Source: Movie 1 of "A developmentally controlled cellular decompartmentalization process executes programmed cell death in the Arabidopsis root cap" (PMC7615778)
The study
The authors use live confocal imaging of fluorescent reporters in Arabidopsis thaliana root tips to follow what happens inside lateral root cap (LRC) cells as they undergo developmentally controlled programmed cell death. LRC cells flank the root meristem up to the start of the elongation zone, where the distalmost ones die.

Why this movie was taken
It is part of the basic description of cell death in the wild type. A root tip of a 4-day-old Col-0 seedling expresses pSMB::NLS-GFP, a nuclear-localised reporter under a root cap-specific promoter (green; brightest areas look white). Propidium iodide (PI, magenta) is a dye used to test plasma membrane integrity; it enters cells when the membrane becomes permeable to it. Single panel; the arrowhead marks a distalmost LRC cell. Maximal projection of 3 slices, registered to compensate for root growth. Printed clock (h:min:s) runs from 0 to 45 min over 16 frames, 3 min apart. No scale bar seen in the frames supplied.

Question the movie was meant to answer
Do the nuclear GFP signal and the PI signal change in the marked cell over time, and if so when, how quickly, and in what order?

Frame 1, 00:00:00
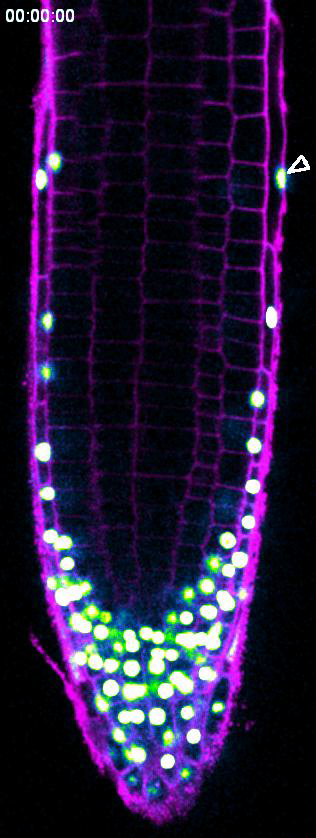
The root cap sheathes the growing root tip: columella cells cover the apex, and lateral root cap (LRC) cells flank the meristem up to the start of elongation. In Arabidopsis, stem cells near the tip keep renewing the cap, while the oldest LRC cells, farthest from the tip, undergo programmed cell death, which limits the cap's extent. SMB is a root cap transcription factor that promotes maturation and death competence. Its promoter here drives a nuclear GFP, so labelled nuclei crowd the columella and run in thinning files up both flanks, while the epidermis and inner tissues are essentially unlabelled.

The GFP tests whether a cell keeps its protein in the nucleus, which requires an intact nuclear envelope and continued import. PI tests the plasma membrane: living cells exclude it, so it stains mainly their walls.

At time zero the marked LRC cell appears alive. Its GFP is still concentrated in a compact nucleus pressed against the thin flank of the root, and PI outlines the cell without obviously filling it. That nucleus is dimmer than the next one tipward, perhaps an early sign of decline, but focal depth or expression level could also explain it. Many other nuclei are saturated, which would hide modest losses.

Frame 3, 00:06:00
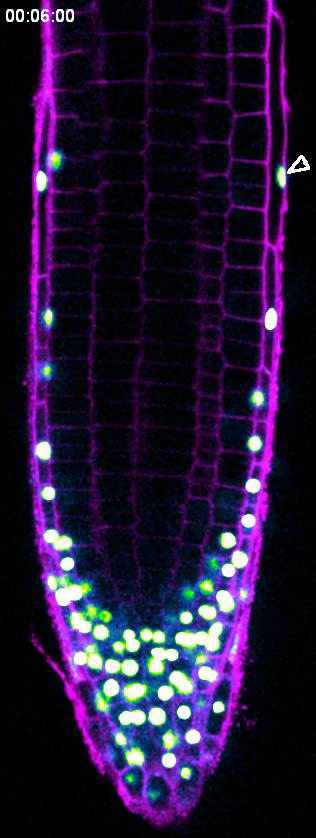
The marked LRC cell holds steady through these six minutes, with both barriers the dyes report on still working. Its NLS-GFP stays in one compact, slender nucleus with no rise in GFP along the rest of the cell, so the nuclear envelope probably remains sealed and import continues. PI still traces the walls around a dark interior, so the plasma membrane is excluding the dye.

The nucleus is unchanged at 3 min and only slightly smaller and dimmer at 6 min, too little to call decline. Faint nuclei on the opposite flank dim a little over the same minutes while keeping their place, and some columella nuclei change too, so a slight shift in focal depth is the simplest reading. Low signal alone therefore does not mark a dying cell. The cell may already be committed to die, since preparatory gene expression and protease accumulation would be invisible to these two reporters.

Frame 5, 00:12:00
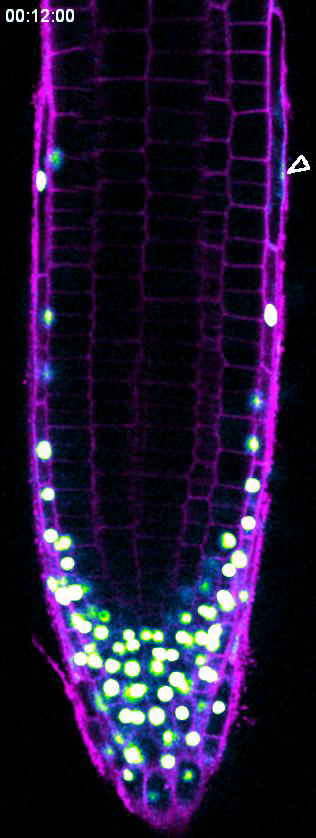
The marked LRC cell has lost its nuclear compartmentalisation while its plasma membrane still appears to exclude PI. At 9 min its NLS-GFP was still in one compact nucleus, about as bright as at the start; by 12 min only a dim remnant stays at the nuclear site. The switch therefore took no more than one 3-min interval.

The released GFP lies in thin strips along the outer side of the cell, in fine strands across it and against the tipward end wall, around a lumen that stays dark. That is the shape of the thin cytoplasm around a large central vacuole, so the tonoplast probably still holds, and the GFP has not simply drifted out of focus. Most likely the nuclear envelope became leaky, though NLS-GFP is small enough to escape through nuclear pores if import failed. Spreading into a larger volume would dim it; acid in the cytosol could quench it further, which neither reporter tests.

The compact nucleus at 9 min argues against gradual GFP loss beforehand. The next LRC cell tipward keeps its bright nucleus, so this step is confined to the individual cell.

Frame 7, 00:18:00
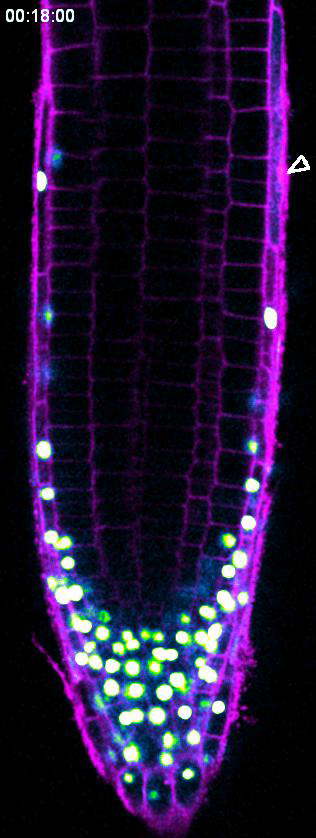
The marked LRC cell's plasma membrane now lets PI through, after its nuclear barrier has failed. At 15 min PI is slight and centred around the former nuclear site, with a small spot of overlapping GFP and PI where the nucleus had been; by 18 min PI is clear in the middle of the cell and weak toward its far, shootward end. The dye is strongest beside the nuclear site, perhaps because it is binding exposed nucleic acid. Clear PI entry therefore trails GFP release by roughly 3 to 9 min.

The GFP has also changed, from cytoplasmic strips and strands still present at 15 min to an even fill across the cell's width and along its length at 18 min. That suggests the tonoplast failed between these two times, mixing cytoplasm and vacuolar contents; no vacuole marker confirms this. If so, vacuolar acid is an unlikely cause of the initial dimming, and the first PI entered before the vacuole gave way. The evenly spread GFP stays within the cell, so the membrane is leaky to a small dye without being torn wide open.

The tipward neighbour still retains nuclear GFP. Fainter, deeper nuclei on both flanks blur over these minutes without PI entry, which fits a shift in focus rather than further deaths.

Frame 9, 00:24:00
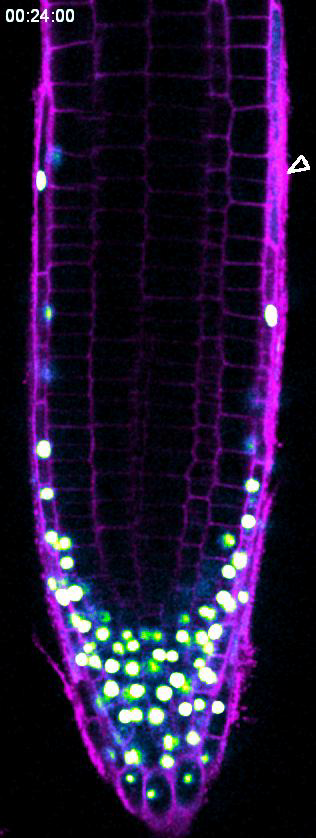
The marked LRC cell has lost nuclear retention and become permeable to PI, and it is now slowly filling with the dye. PI deepens in the lumen from 18 to 24 min, most strongly around the former nuclear site, while no nucleus re-forms there. PI entry is therefore more gradual than the GFP release. Dye is probably still crossing the leaky membrane and binding exposed nucleic acid.

A weak, even GFP haze persists along the whole cell, including the former nuclear site, where strong PI hides it in the overlay; it is as bright at 24 min as at 18 min. The protein has thus been neither degraded, quenched nor washed out over these minutes. Being far larger than PI, it probably cannot cross the membrane that PI crosses. The cell keeps its elongated outline, presumably held by its wall, so corpse clearance is not yet visible.

The tipward neighbour still holds a bright nucleus. A faint nucleus farther tipward fades without filling its cell with GFP, while some cap nuclei brighten, so focal drift is likelier than a second death.

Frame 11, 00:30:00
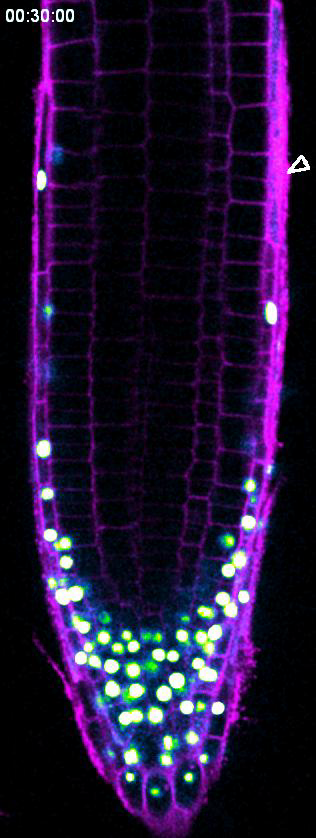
The dead LRC cell continues slowly along the same course: PI deepens only modestly around the former nuclear site, where uptake is levelling off, and advances mainly toward the far, shootward end, which had stained late. No nucleus re-forms. With the membrane already permeable to PI, this is probably passive dye entry and binding rather than a new step. The even GFP haze remains along the whole cell at about the same strength, so loss of compartments has not been followed by rapid destruction or escape of all protein, although slow degradation could be under way.

The haze ends at the cell's tipward end wall, and the next LRC cell keeps a compact bright nucleus and a darker lumen. The contents are therefore not visibly spilling into that neighbour, perhaps because plasmodesmata are closed. The far LRC cell on the opposite flank also keeps its nucleus, so death is not synchronous around the root. Fainter flank nuclei dim while other spots appear, which still fits focal drift.

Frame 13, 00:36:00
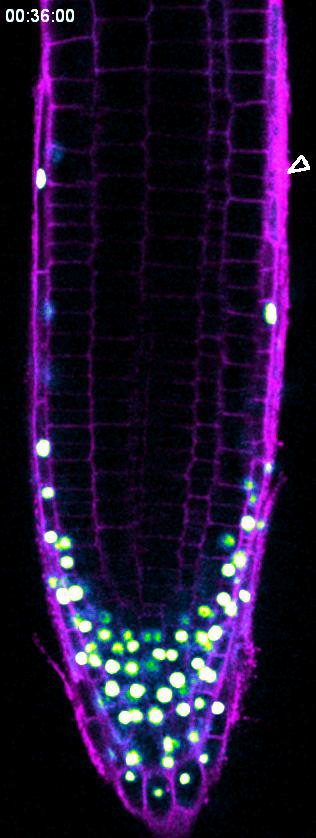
The dead LRC cell has nearly finished taking up PI: staining stops rising in the middle and toward the tip, and only the shootward end is still catching up. This late arrival far from the former nuclear site suggests that PI either enters mainly near the middle or binds nucleic acids that are most concentrated there and perhaps dispersing. These two reporters cannot separate those options. The GFP haze thins slightly along the whole cell rather than retreating from the nuclear site; strong PI merely hides it in the overlay. The slow loss may be degradation, leakage or bleaching, or partly a change in the optical section.

The cell has not visibly collapsed. Its inner boundary blurs as epidermal cross walls come into view across it, but the living tipward neighbour shows the same, so the section has probably shifted rather than the corpse flattened. The next LRC cell tipward and the far LRC cell on the opposite flank keep compact, bright nuclei, so more than 20 min after the first cell's nuclear failure, neither has visibly followed.

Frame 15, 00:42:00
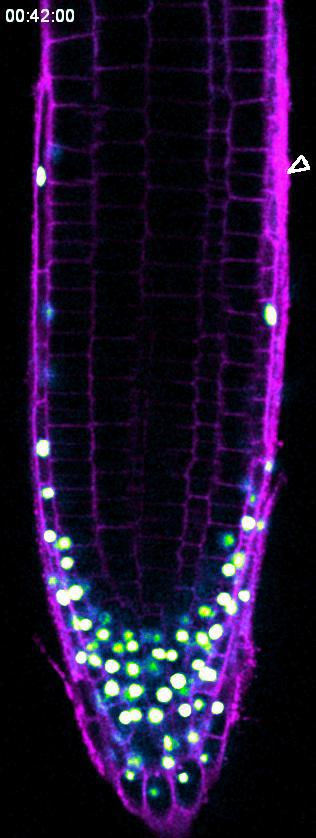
The dead LRC cell is in the aftermath of death, with no new step visible: PI covers most of its length and has stopped rising, with a slight fall in the middle. The GFP haze continues to thin but remains along the whole cell, at about two thirds of its earlier strength above background. The living tipward neighbour's nucleus stays nearly constant, so bleaching alone is unlikely; slow degradation, slow leakage or the shifting optical section could each contribute. About 30 min after the nucleus failed, the corpse is still in place, so death and removal of the corpse are clearly separate in time.

The tipward neighbour and the far LRC cell on the opposite flank still hold compact, bright nuclei, which supports a decision made cell by cell.

One nucleus low in the columella is compact at 36 min and an irregular, diffuse patch at 39 min that keeps most of its GFP. Such an abrupt spread, while the nuclei beside it stay compact, makes nuclear leakage a real possibility, although the cell shows no PI filling and movement through focus is not excluded. An apical nucleus that dims by 42 min had been equally dim early on and then brightened, so it is probably moving in and out of focus.

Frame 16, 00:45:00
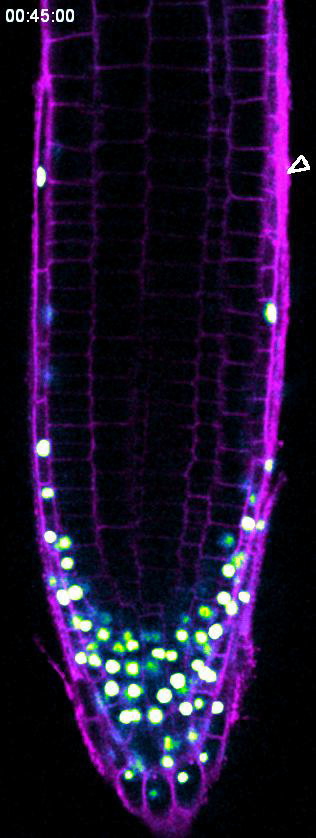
The dead LRC cell takes no new step in the last three minutes: PI fills most of its length, thin GFP haze persists throughout it, no nucleus re-forms, and the corpse stays in place. Within 45 min it has died without being visibly cleared, and neither the tipward neighbour nor the far LRC cell on the opposite flank has lost its compact nucleus.

Across the movie, NLS-GFP leaves the nucleus abruptly between 9 and 12 min but stays in cytoplasmic strips until 15 min, then fills the cell evenly by 18 min. PI is slight at 15 min, clear by 18 min and levels off in the middle of the cell at about 27 min, reaching the shootward end some 10 min later. Nuclear compartmentalisation therefore fails before the plasma membrane becomes clearly PI-permeable, so PI alone would date death late. What breaches each barrier is untested here; the even fill suggests the vacuole collapsed after the nucleus leaked, so vacuolar hydrolases are an unlikely cause of the nuclear failure.

The diffuse GFP patch low in the columella spreads and dims further while nearby nuclei stay compact. Nuclear leakage there remains possible, but that cell shows no clear PI filling.

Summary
Lateral root cap (LRC) cells sheathe the root meristem, and the oldest, farthest from the tip, die by a developmental programme that limits the cap's extent. NLS-GFP marks nuclear compartmentalisation, while PI tests the plasma membrane. The marked LRC cell held a compact GFP nucleus and excluded PI from 0 to 9 min. By 12 min its nucleus had lost most GFP, which lay in thin cytoplasmic strips around a dark lumen, so nuclear retention failed first. At 15 min the strips persisted and PI was slight, centred on the former nuclear site. By 18 min PI had clearly entered and GFP filled the cell evenly, probably because the vacuole had collapsed. PI then deepened, levelling off mid-cell by about 27 min and at the shootward end some 10 min later. The even GFP haze stayed along the whole cell and thinned by roughly a third by 42 min. The corpse was not visibly cleared. The next LRC cell tipward and the far LRC cell on the opposite flank kept compact nuclei throughout.

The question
Yes, both signals change, and GFP changes first. NLS-GFP is compact at 9 min and dispersed at 12 min, so most leaves the nucleus within one 3-min interval. PI is slight at 15 min, clear at 18 min and levels off mid-cell at about 27 min. Clear PI entry thus trails GFP release by roughly 3 to 9 min and develops more slowly. The movie answers order and approximate timing clearly for this one cell, but only partly in general. Three-minute sampling and haze from the root surface could hide a very small early PI leak. The late, slow loss of GFP and PI cannot be separated from a shift of the optical section. Envelope rupture versus failed nuclear import is also unresolved.

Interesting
First, released GFP stayed in cytoplasmic strips at 12 and 15 min and was even by 18 min. The tonoplast probably fails after nuclear retention, letting cytoplasm and vacuolar contents mix. Another movie of the set shows the same two stages in a wild-type LRC cell, but with nearly 30 min between nuclear leakage and even fill, so the delay varies. I am confident of the pattern, less so of the cause; imaging a tonoplast marker and a vacuole-lumen marker with NLS-GFP would order these events.

Second, the dead cell took up PI but kept a GFP haze for at least 27 min after clear PI entry. Its plasma membrane may become permeable to small molecules while still holding proteins in, which would confine hydrolases to the corpse; slow escape of a large protein is the alternative. Inert fluorescent tracers of graded size would test this.

Third, PI was strongest around the former nuclear site and reached the shootward end last. It may bind nucleic acids concentrated there, or enter through a local breach. In the smb-3 mutant movie, GFP fades over about 12 min and PI then collects in a nucleus that keeps its shape, which supports nucleic acid binding there; in this wild-type cell no PI-bright nucleus persists. A membrane-impermeant dye that does not bind nucleic acid would separate the options.

Fourth, a nucleus low in the columella turned from compact to diffuse between 36 and 39 min and dimmed by 45 min, without clear PI filling. It could be nuclear leakage in another cap cell, but confidence is low because the tip shifts through focus. Full-depth stacks, longer recording and a second nuclear marker such as histone-RFP would test this.

